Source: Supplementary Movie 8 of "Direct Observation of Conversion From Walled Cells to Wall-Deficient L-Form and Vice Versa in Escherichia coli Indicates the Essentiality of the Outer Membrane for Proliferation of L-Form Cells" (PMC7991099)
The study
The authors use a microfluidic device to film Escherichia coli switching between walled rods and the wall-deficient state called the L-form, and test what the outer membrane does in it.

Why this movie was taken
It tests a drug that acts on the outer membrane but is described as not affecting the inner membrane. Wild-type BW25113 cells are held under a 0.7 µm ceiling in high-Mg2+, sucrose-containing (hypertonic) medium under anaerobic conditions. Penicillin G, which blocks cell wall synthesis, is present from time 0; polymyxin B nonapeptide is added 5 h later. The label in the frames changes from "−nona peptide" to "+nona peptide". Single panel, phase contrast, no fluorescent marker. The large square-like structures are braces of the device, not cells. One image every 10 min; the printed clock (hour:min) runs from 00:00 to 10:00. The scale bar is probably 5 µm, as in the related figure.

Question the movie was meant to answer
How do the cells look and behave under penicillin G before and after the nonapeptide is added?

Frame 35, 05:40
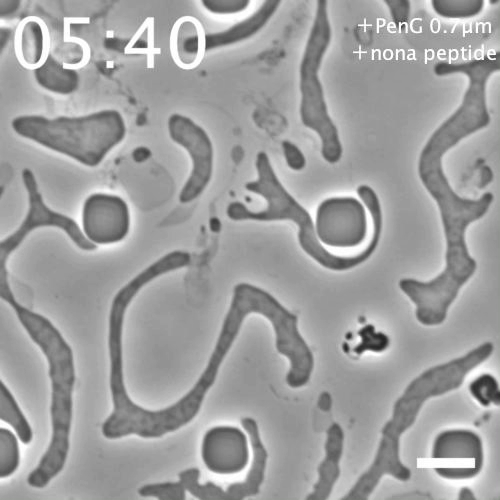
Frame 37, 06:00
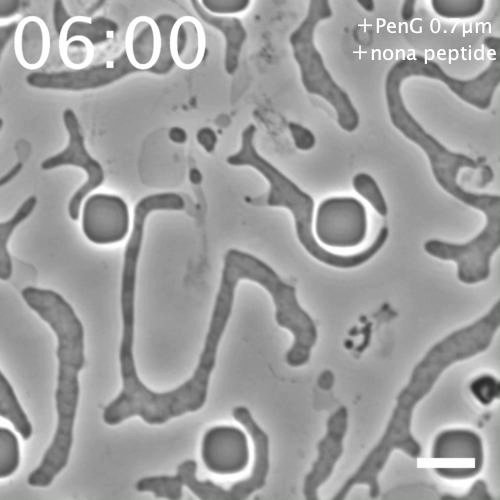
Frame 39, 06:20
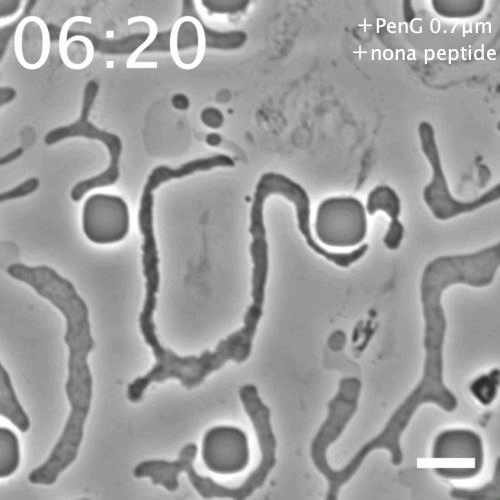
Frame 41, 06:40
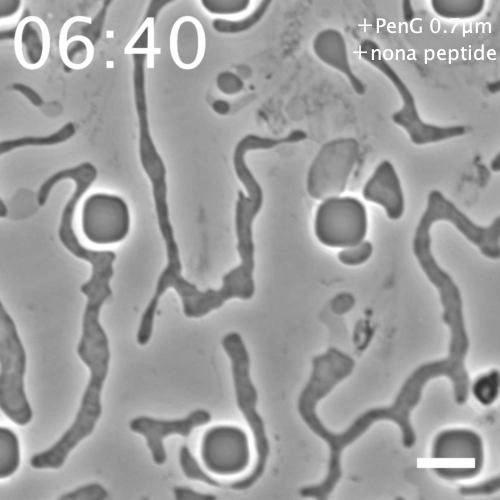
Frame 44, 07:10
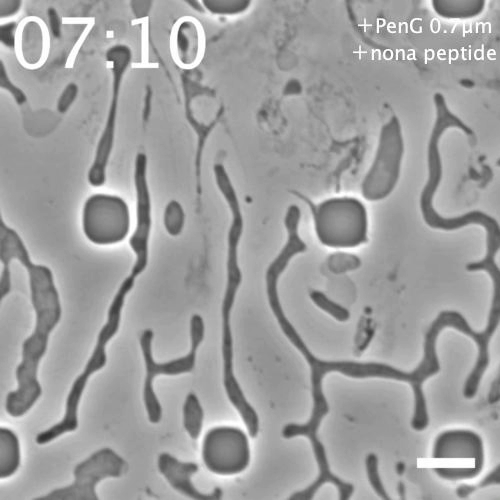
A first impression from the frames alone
Neighbours of a bursting cell darken and crinkle together, then recover. Seen: between 06:10 and 06:20 the middle-brace cell is replaced by a granular ghost. In the same interval the U-shaped cell becomes dark and ragged (about 77 to 67 µm²) and the two-lobed body darkens, while the lower-right tube keeps its tone. Both darkened cells become smoother and paler by 06:30 to 06:40. Inference: a local, reversible water loss. Released lysate or ions, a local flow or osmotic pulse, or membrane depolarisation could each link lysis to neighbour stress. Ten-minute sampling cannot order the burst and the shrinkage, so a common cause is equally possible.

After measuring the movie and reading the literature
One wall-less cell crumples, then partly recovers
A wall-less E. coli cell went dark, thin and ragged for one frame and then partly recovered; a few cells in a second movie did much the same, and ten-minute imaging cannot tell whether a bursting neighbour, a shared disturbance or the cell itself was the cause.

The cause is untested; what is seen is narrower than the title offered. Of the two neighbours said to darken together, one is confirmed. Between 06:10 and 06:20 the U-shaped L-form becomes thin, dark and ragged: darkness 38 to 71, then 55, while area falls about 16% at mid thresholds. Background and brace are steady, and equally wide tubes are paler. Recovery is partial, and the cell is soon no longer one U. The two-lobed body's likely precursor was already darker at 06:10, before the other cell vanished, though its identity is uncertain.

Something similar occurs in the CHIR-090 movie: four episodes in three cells. A Y-shaped cell crinkles and darkens before the drug and recovers after its addition. An arch-shaped cell darkens and returns twice. An upper-right cell darkens from 49 to 65 and later falls to 39. None was verified in the polymyxin B or magnesium movies, and one opened movie was not analysed.

I read this as collapse of a compromised envelope, reversible in some cells: the main movie's left tube darkens from 30 to 74 over 50 minutes before breaking down, and under polymyxin B nearly all cells wrinkle. I hold it at only about 45%, because the evidence is divided. All four intervals containing a counted episode also contain another cell's lysis or crumpling. At frame 33 of the CHIR-090 movie two cells darken as a rod turns granular. This favours the first reader's trigger or a shared disturbance more than I allowed at first.

On the other side, four measured bystanders stay nearly flat at the frame-31 lysis, none newly darkens at frame 34, and at frame 40 a nearer rod stays flat while the farther arch darkens. Darkening along the U-cell does not fall simply with distance from the debris. Two other cells rose about 10 units in the main movie at the same frame, which suits a wider disturbance. Lysis is common and no base-rate test was possible. Water loss is inferred; summed darkness rose.

Figure 5 skips the interval, and the passages found mention wrinkling only with lysis. Reversible shrinkage after imposed shock is known in walled E. coli. What may be left is modest: a dark, wrinkled L-form in a still frame may sometimes be alive. Second-scale imaging and laser lysis of one cell would settle the neighbour question.

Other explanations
(a) A burst triggers collapse in some neighbours: about 20%. For: the 4 of 4 coincidences above. In Video_9 the upper-right cell and the rod seem joined through a pale outer-membrane compartment, a possible route (inference). Against: at the frame-31 lysis the V cell, rod, lower-right and upper-right cells stay nearly flat (39.5 to 38.4, 46.5 to 47.4, 37.4 to 34.7, 44.8 to 46.7). At the frame-34 lysis the Y, V and arch cells do not darken and the upper-right cell, already dark, does not rise. At frame 40 a closer rod and the Y cell stay flat while the farther arch darkens. Only 1 of 7 automatically flagged lysis-like intervals in Video_9 after frame 28 (31, 34, 36, 38, 39, 42, 54) coincides with a counted onset; the flag is unvetted, misses the rod at frame 33, and frame 42 is the Y cell itself. In the main movie the U-cell is darker at 90-250 px from the ghost (70-77) than within 90 px (59.7), but 48.9 at 250-300 px, so there is no simple gradient.
(b) Common cause (flow, osmotic pulse, mechanical stretch): about 28%. For: two Video_9 cells darken in the same interval as a lysis at frame 33; the U-cell moved and its skeleton lengthened from 608 to 681 px; in the main movie a right-hand cell also rose from about 48 to 58 in frame 39 and a left one from 45 to 54 (matching by position). Against: the left tube stayed flat, and narrowing alone does not give the tone.
(c) Artefact (focus, display, splice, merger): about 7%. Checks argue against it for tone, less so for area.

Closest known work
Nearest opened: PMC3325977. Walled E. coli shrink in seconds after sucrose upshock and recover, with a fast phase of about 15-20 min. Same: reversible shrinkage on a fitting timescale. Differs: imposed shock, walled cells. Left as new: recovery of a few wall-less cells from a dark, thin state with no imposed shock reported at that moment.
PMC8372035 (opened): osmotic delay of beta-lactam lysis, with lysis after turgor recovery; imposed flow, no neighbour effect in the passages read.
PMC7991099 (source; opened): wrinkling as part of lysis under polymyxin B; no recovery described.
PMC7438516 and PMC8902688 (abstracts only): dead-cell material alters drug survival or growth; no rapid shrinkage. PMC9981463 (abstract only): phage endolysins affect bystanders; Gram-positive.

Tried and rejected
Overlap tracking of reversible darkening flagged 26 of 791 windows in Video_9, 6 of 398 in Video_7 and 8 of 421 in the main movie. These are unvetted, include duplicates, debris and overlay effects, and the Video_9 list was printed only in part. The tracker misses the target U-cell because it moves, so it gives no event rate. Mask loss as a lysis detector was dominated by movement. The roughness index failed to resolve visible raggedness. In a check the 'lowrod' seed fell on the Y cell and is not an independent neighbour. Focus or display change rejected; narrowing alone rejected. Video_4 not analysed.

